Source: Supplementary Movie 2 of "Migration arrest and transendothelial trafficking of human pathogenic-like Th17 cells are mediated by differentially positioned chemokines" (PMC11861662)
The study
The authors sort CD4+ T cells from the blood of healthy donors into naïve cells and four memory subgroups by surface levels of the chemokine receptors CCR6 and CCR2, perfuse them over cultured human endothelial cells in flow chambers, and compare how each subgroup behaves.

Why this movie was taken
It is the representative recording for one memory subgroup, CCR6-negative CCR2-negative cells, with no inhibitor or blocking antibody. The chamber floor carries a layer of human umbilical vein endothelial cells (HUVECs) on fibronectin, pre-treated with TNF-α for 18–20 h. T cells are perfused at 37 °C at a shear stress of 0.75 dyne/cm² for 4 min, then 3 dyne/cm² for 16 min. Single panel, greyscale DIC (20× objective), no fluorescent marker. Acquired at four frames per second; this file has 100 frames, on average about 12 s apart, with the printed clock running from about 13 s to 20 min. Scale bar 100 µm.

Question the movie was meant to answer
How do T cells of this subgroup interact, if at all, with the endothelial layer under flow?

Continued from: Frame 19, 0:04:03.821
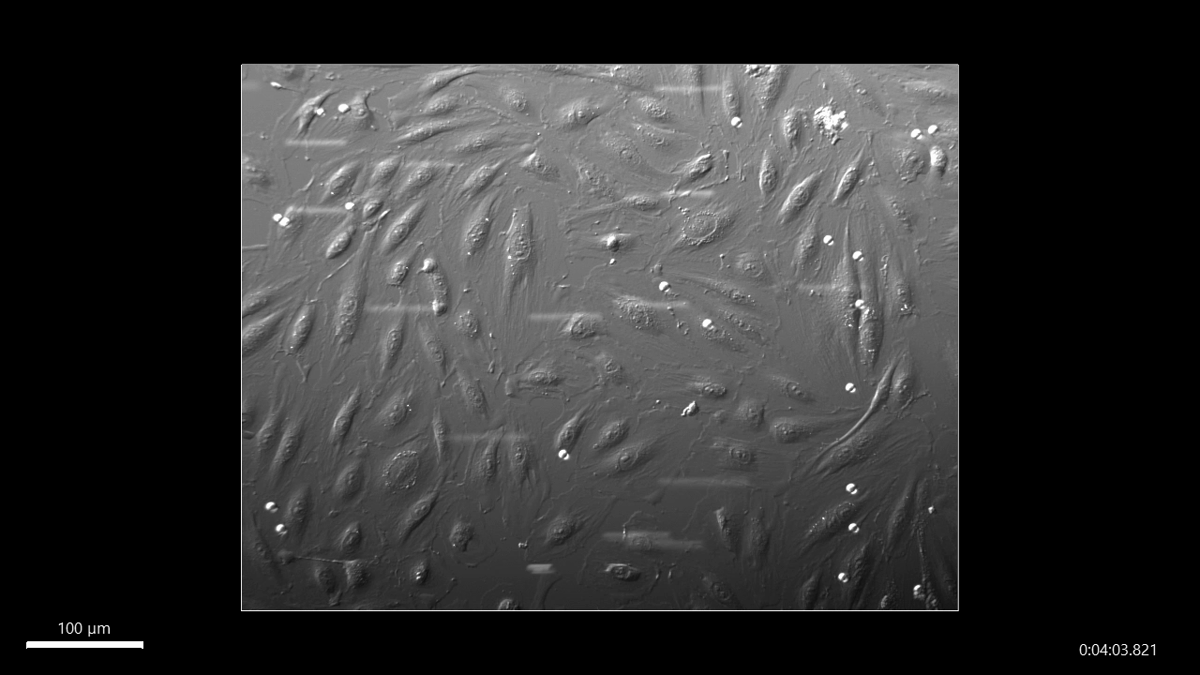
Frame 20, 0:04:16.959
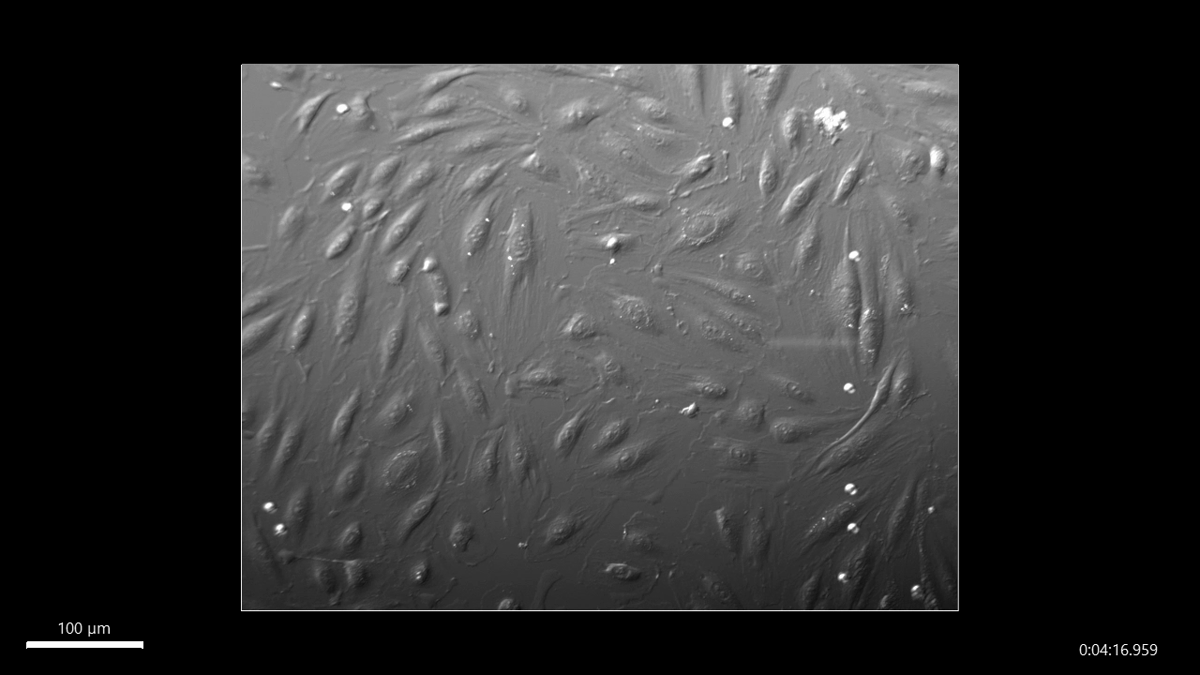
The higher shear is now stripping away weakly bound T cells, which points to bond strength as the main limit on who stays. Of about twenty round attached cells, roughly ten remain and ten have gone, including the one that had slid on the right-hand spindle-shaped HUVECs, both cells right of centre, the one above the lower centre, and pairs near the left and upper right. All four spread cells stay, moving only a few micrometres, so spreading goes with resistance to drag here. My view that insecure cells yield by moving rather than letting go was premature.

The holders beside the long curved HUVEC and at the lower left, with the lower-right group, shifted by no more than about 2 µm, so their adhesion, probably through activated integrins, bears the load although they remain round. One cell on a right-hand spindle-shaped HUVEC slid about 3 µm, and one near the top about 7 µm (0.5 µm/s), probably still exchanging bonds.

No new arrest is evident, and only one faint streak is visible. Faster flow should hinder capture, but fewer T cells may also be arriving. No crossing is clear in this softly focused frame, and the endothelium looks intact.

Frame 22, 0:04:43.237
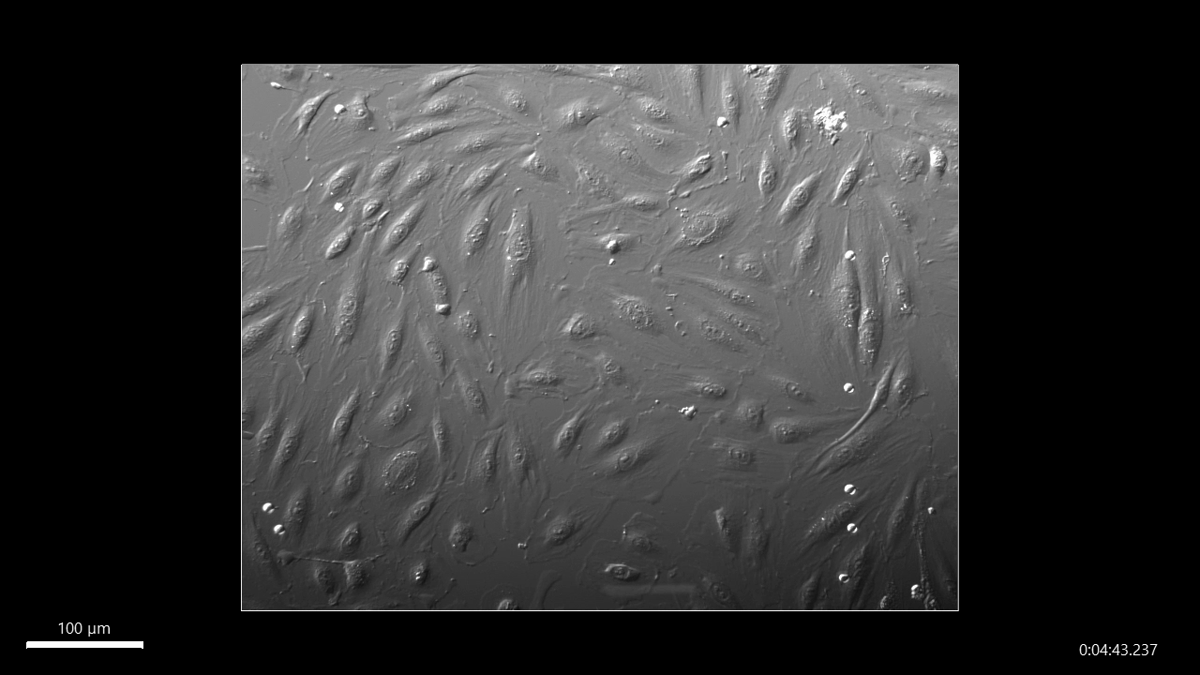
The survivors of the shear rise now hold firm. Drag seems to have removed the weak binders quickly, within roughly the first half minute, leaving about ten round T cells and four spread ones, none of which detached over these 26 s. The holder beside the long curved HUVEC, the lower-left pair and the lower-right group shifted by about 2 µm or less, as expected if activated integrins, probably LFA-1 and VLA-4, share the load over many bonds.

A few round survivors still yield slightly downstream. The cell near the top moved about 5 µm and is slowing, from about 0.5 to 0.1–0.3 µm/s, consistent with strengthening adhesion. The cell on the spindle-shaped HUVEC crept about 4 µm and one at upper left about 7 µm. Slow slippage or early crawling could explain these movements.

The spread cells keep reshaping: the pair left of centre stays moulded to the two ends of its HUVEC, and the cell on the mid-field spindle-shaped HUVEC shows one bright and one dark lobe. One cell streaks past, and no new arrest is evident, so capture remains rare. The round cells' crisper relief accompanies sharper endothelium, so it probably reflects focus. None clearly crosses.

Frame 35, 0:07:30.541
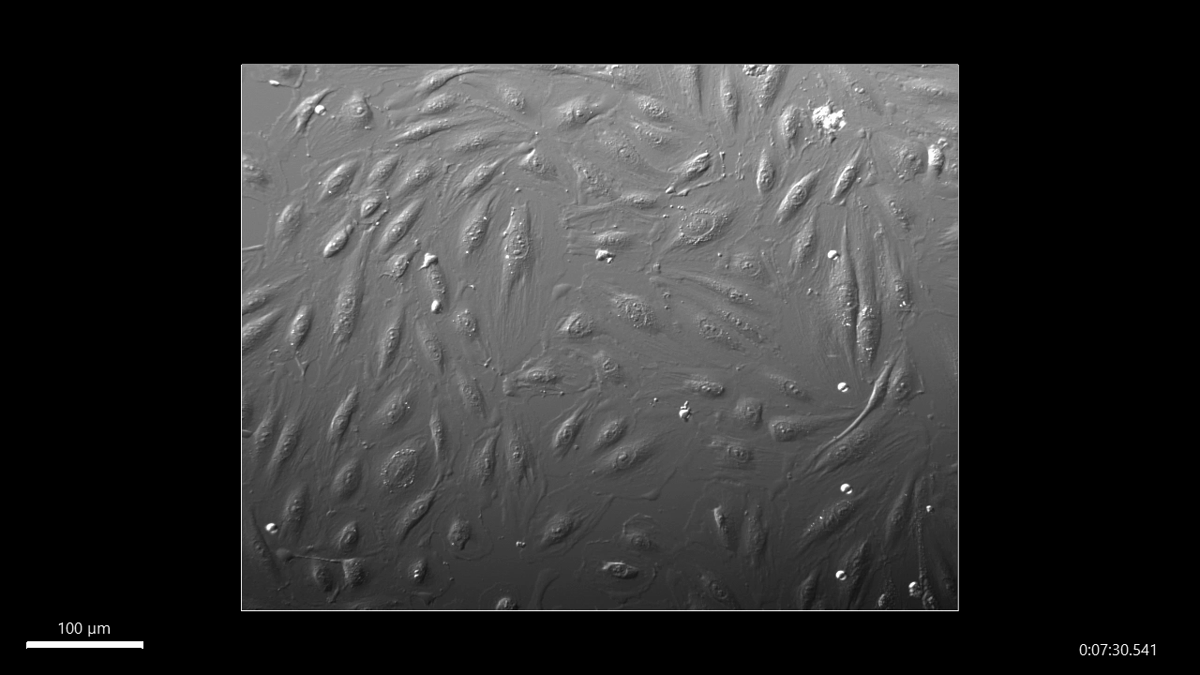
The round T cell population continues to thin at high shear, more slowly than during the first half minute, while none of the spread cells is lost. Of about ten round survivors, six remain: an upper cell at the lower left was lost first, then one at upper left and the cell near the top, and later one from the lower-right group, which had slid about 5 µm downstream just before. My note that the survivors hold firm was too strong for round cells; some bonds probably fail only under prolonged load. No flattened T cell is evident where they vanished, so detachment is likelier than crossing.

All four spread cells persist. The one on the mid-field spindle-shaped HUVEC crawled about 12 µm, off the nuclear region of its host, while the other three moved only a few micrometres and changed shape.

The holder beside the long curved HUVEC and two lower-right cells shifted only a few micrometres, partly slow drift of the whole field. The cell on the right-hand spindle-shaped HUVEC crept about 12 µm downstream, then nearly stopped, suggesting strengthening adhesion. One at upper left moved about 15 µm (0.1 µm/s), compatible with slippage or crawling.

Around 6:00–6:15 a T cell briefly touched a lower-right holder, then left, possibly secondary capture. No new lasting arrest or clear crossing is visible.

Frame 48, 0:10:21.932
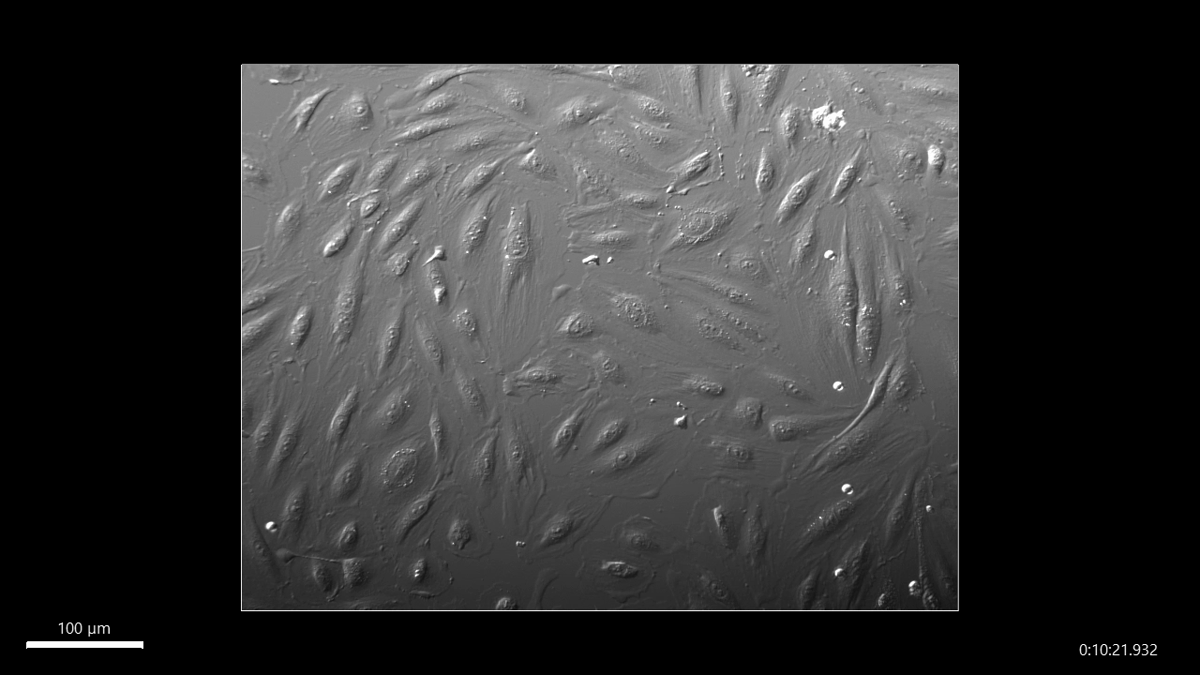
The spread T cells are now the motile ones, crawling over the endothelium while most round cells stay nearly stationary. Over almost three minutes the cell from the mid-field spindle-shaped HUVEC moved about 11 µm downstream as an elongated body, the drop-shaped cell below it about 11 µm across the flow, and the pair on the HUVEC left of centre about 8 and 12 µm along that HUVEC, roughly 3–4 µm/min. Their changing outlines and differing directions suggest actin-driven crawling on integrins rather than drag. Each keeps a patchy bright and dark relief with protrusions, which in other work fits T cells flattened or crawling on top better than transmigrated ones, which turn evenly dark and compact (PMC9254146). Crossing is therefore not shown.

Five of the six round survivors remain. The cell on the right-hand spindle-shaped HUVEC and the holder beside the long curved HUVEC crept only about 3–4 µm downstream, while the lower-left and both lower-right cells stayed within about 3 µm. The upper-left survivor reached a spindle-shaped HUVEC and disappeared around 9:15; detachment is likelier than crossing, but unproven. No new lasting arrest is evident.

A rounded HUVEC at upper left raises a bright ridge along its edge, probably a membrane ruffle; it had a knobbly rim at 13 s that later faded.

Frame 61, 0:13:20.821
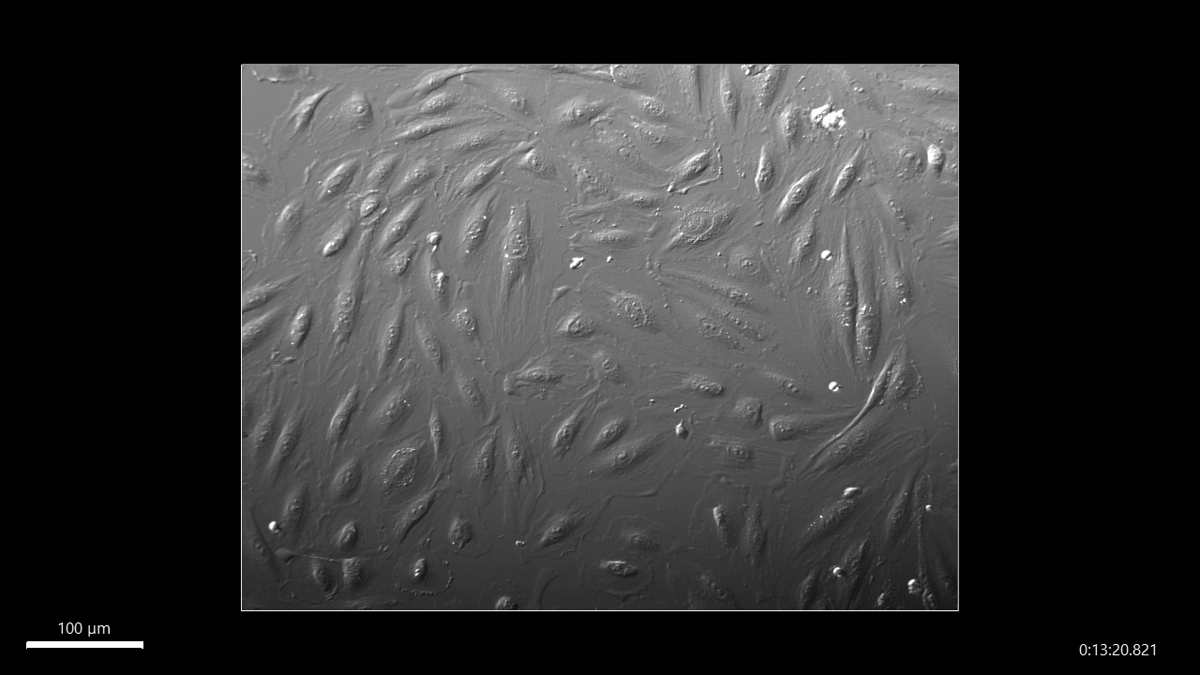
The four spread T cells continue to crawl, and two more of the bound cells now begin to change shape. All five round survivors of the shear rise remain nine minutes into high shear. The upper of the two lower-right cells was round until about 11:50, was flattening by 12:42, and is now roughly twice as long as wide, having shifted about 4 µm upstream. Drag would not push it that way, so its actin cytoskeleton is probably driving spreading on integrins. The lower-left cell has moved about 2 µm and shows a second small lobe. Neither has visibly crossed. Arrest and spreading can thus be many minutes apart in this subgroup.

The cells on the right-hand spindle-shaped HUVEC and beside the long curved HUVEC crept about 3 µm downstream and stay round; the latter trails a thin thread upstream, perhaps a stretched membrane tether.

Left of centre, the upper T cell rounded into a head with a narrow tail, a crawling shape, and moved about 16 µm across the flow, while the lower moved about 13 µm along and over its HUVEC. The mid-field cell shortened, became lobed and moved about 13 µm downstream, and the drop-shaped cell about 7 µm across the flow. No new lasting arrest is evident.

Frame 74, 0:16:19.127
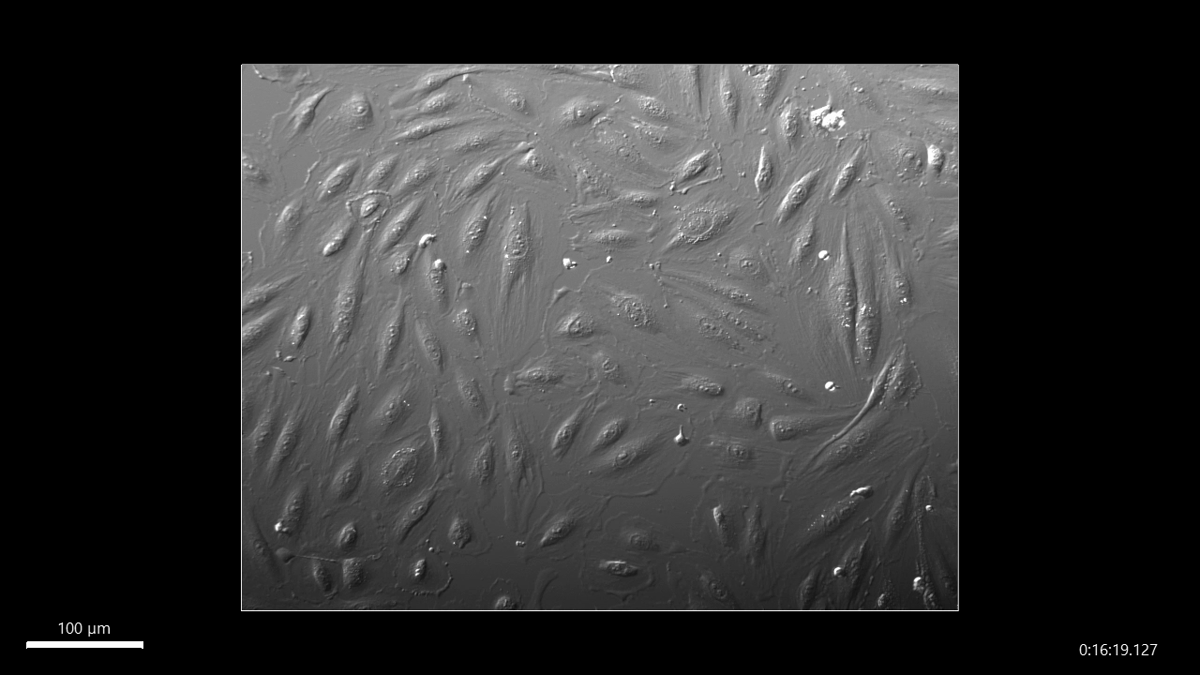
Two more firmly held T cells have shifted from passive holding towards active movement, joining the four that have crawled since early high shear. The upper lower-right cell stretched into a long thin body along a HUVEC, then shortened somewhat, and advanced about 8 µm further upstream, which strengthens the case for polarised crawling. The lower-left cell moved about 5 µm upstream, gradually losing its round outline beside a HUVEC. Movement against drag suggests actin-driven traction; in other work, CD4+ T cells crawl upstream on ICAM-1 and initially on HUVECs, and blocking LFA-1 abolishes it (PMC6527389).

The lower of the lower-right cells stayed round and in place, and those on the right-hand spindle-shaped HUVEC and beside the long curved HUVEC stayed round and slipped about 3–4 µm downstream, so activation remains uneven.

Left of centre, the upper T cell flattened into an arc and the lower moved about 11 µm towards it. The mid-field cell crawled about 7 µm downstream and the drop-shaped cell, now with a narrow tail, about 8 µm across the flow. The lower-left cell's changed outline could mean spreading or early entry beneath the endothelium, but crossing is not shown. No new lasting arrest is evident.

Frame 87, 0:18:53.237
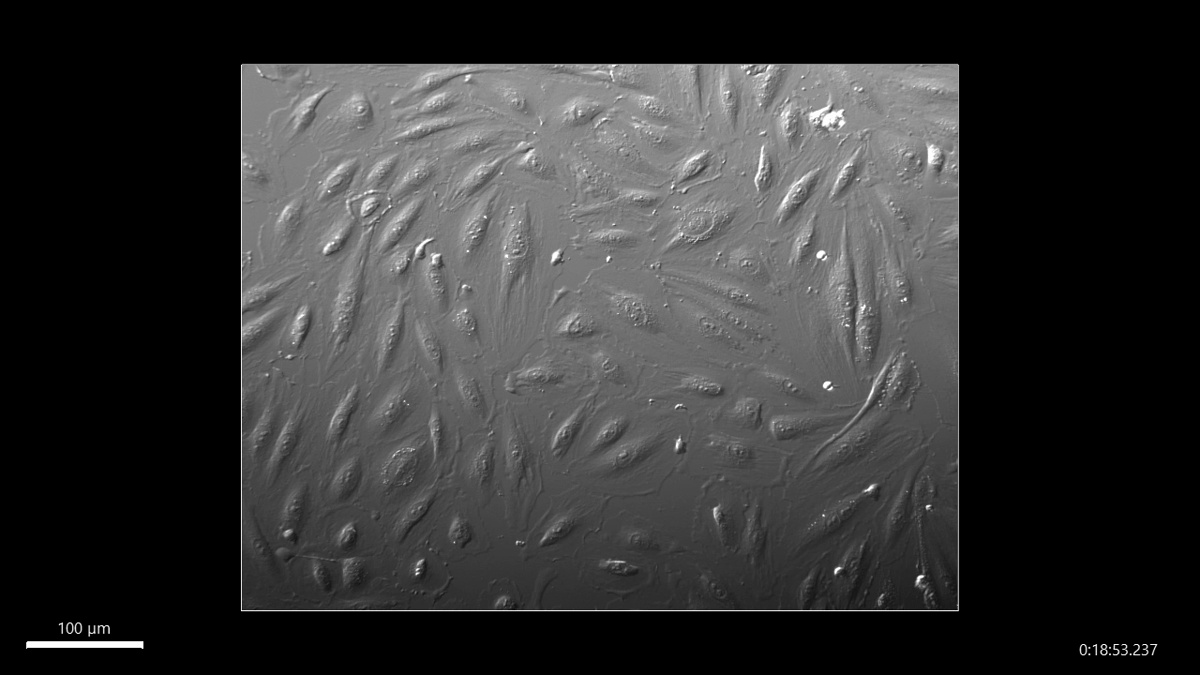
The lower-left T cell is the clearest candidate for early crossing, though flattening on top explains it as well. It moved about 10 µm, upstream and across the flow, and became a smooth, dimmer body beside its HUVEC, losing about a third of its bright relief while round T cells elsewhere kept theirs. In other work, transmigrated T cells turn evenly dark and stay so, whereas flattened ones show patchy contrast and can brighten again (PMC9254146). This cell still has a bright and a dark side, so crossing is not proven.

The upper lower-right cell advanced about 10 µm more upstream, near 4 µm/min, and its long bright body shortened into a knob at the end of a HUVEC. This fits integrin-based crawling, perhaps with a rear that retracts or slips under a HUVEC edge. The other lower-right cell and the two round holders shifted only about 3 µm or less, so motility remains uneven.

Left of centre, the upper T cell stretched into a sinuous shape and moved about 9 µm, and the lower shifted about 4 µm. The mid-field cell crawled about 12 µm, mainly downstream, and the drop-shaped cell about 6 µm across the flow. No new lasting arrest is evident.

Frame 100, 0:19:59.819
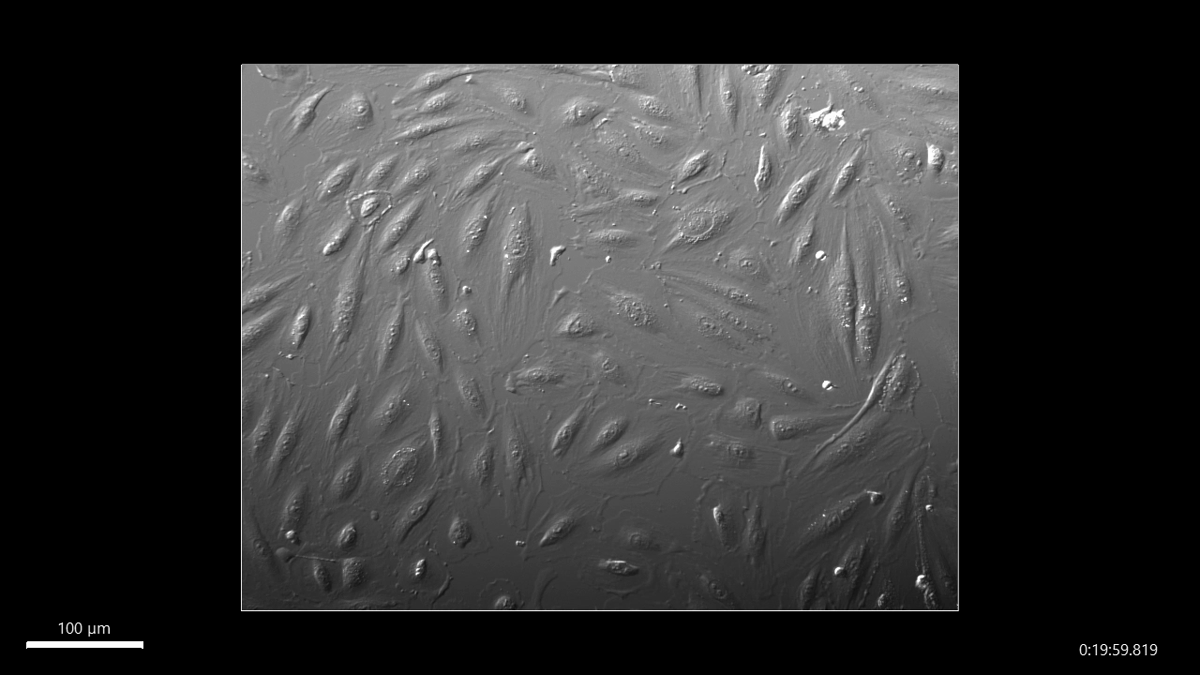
The T cells that survived the shear rise end the recording still firmly bound, and about two thirds of them have spread or crawled. Nine remain almost 16 minutes into high shear. Three are round and nearly fixed: those on the right-hand spindle-shaped HUVEC and beside the long curved one, and the lower of the lower-right pair. The upper one moved about 6 µm, now mostly across the flow, and became a rounder, duller knob, so its crawling probably changed direction; its loss of relief could be flattening or partial entry under the HUVEC edge.

The lower-left cell shows a compact, brighter cap again after shifting only about 2 µm. This weakens my reading that it was passing beneath the endothelium: a cell changing shape on top fits better.

The four early spreaders slowed, moving about 3 µm or less in this last minute. Left of centre, the lower T cell now touches the still elongated upper one, and the mid-field cell has stretched to about 20 µm long. For this subgroup, the movie shows capture, shear-resistant arrest in a minority, and spreading with slow crawling in six of the nine that persist, with no proven crossing.

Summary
TNF-α-treated HUVECs model an inflamed vessel wall. In other work, selectins and VCAM-1 capture flowing T cells, and activated integrins then arrest them; none of these molecules is labelled here. At 0:13 the endothelium had no clear T cell population. By 1:44 about 18 T cells were on it, one in place since 0:26. Until 4 min, capture and loss stayed roughly matched, with about 12–30 cells present. Most contacts were brief, some probably rolling at 0.4–3 µm/s. From about 2:53 some arrested cells left the round state, and by 4:04 four had spread. Around 4:04, longer streaks showed faster flow. Of about twenty round cells then attached, roughly ten remained at 4:17, six at 7:31 and five from 10:22 to the end, so weak bonds failed quickly and others under sustained load. All four spread cells stayed and crawled, at up to about 3–6 µm/min. No new lasting arrest was evident at high shear. From about 12:40, two of the five formerly round cells also changed shape and moved upstream, while two round cells slipped slightly downstream and one stayed put. The endothelium stayed broadly intact while individual HUVECs remodelled.

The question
The movie answers most of it. CCR6-negative CCR2-negative T cells do interact with inflamed endothelium: they attach at low shear (1:44–3:21), some probably roll, a minority arrest firmly enough to survive higher shear (4:04 to 20:00), and most of those spread and crawl slowly. About nine of the 24 cells attached at 4:04 remained; six of the nine spread or crawled, four of them from the low-shear phase on. I saw no proven transmigration. The crawlers keep patchy bright and dark relief, whereas transmigrated T cells turn evenly dark and compact (PMC9254146), and the lower-left candidate at 18:53 brightened again by 20:00. DIC alone leaves crossing open. One unblocked recording cannot show which molecules act or how this subgroup compares with others. In companion recordings of this subgroup, about ten T cells remained at 20 min in the pertussis toxin control and only about one after the toxin, so lasting adhesion probably needs Gi-coupled chemokine signalling through receptors other than CCR6 and CCR2.

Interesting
First, spreading went with staying. All four cells that had spread by 4:04 survived 16 min of high shear, against five of about twenty round ones. Spreading may add integrin bonds and lower drag, or both may simply follow from stronger activation. The observation is clear but the numbers are small; blocking actin dynamics or integrins after arrest would test it.

Second, motility differed between cells. After 10:22 two late spreaders travelled about 19–24 µm upstream, one early spreader went mainly downstream, others moved across the flow, and two round cells slipped about 8–10 µm downstream. In other work, CD4+ T cells crawl upstream on ICAM-1 through LFA-1 but downstream on VCAM-1 alone (PMC6527389), so local ligands or integrin activation may differ. I am fairly confident of the movement, not the cause. Blocking LFA-1 or VLA-4, with ICAM-1 and VCAM-1 imaging, would test it; dye-labelled T cells and confocal sections through VE-cadherin-stained junctions would settle whether any crossed.

Third, some HUVECs remodelled: one at upper left lost a knobbly rim seen at 0:13 and raised a bright edge ridge by 10:22, and one beside the long curved HUVEC developed a rougher edge by 20:00. Shear, T cell contact or cytokine stress could drive this, and the early rim shows that not all ruffling needs them. T cell-free flow and live actin imaging would separate these.

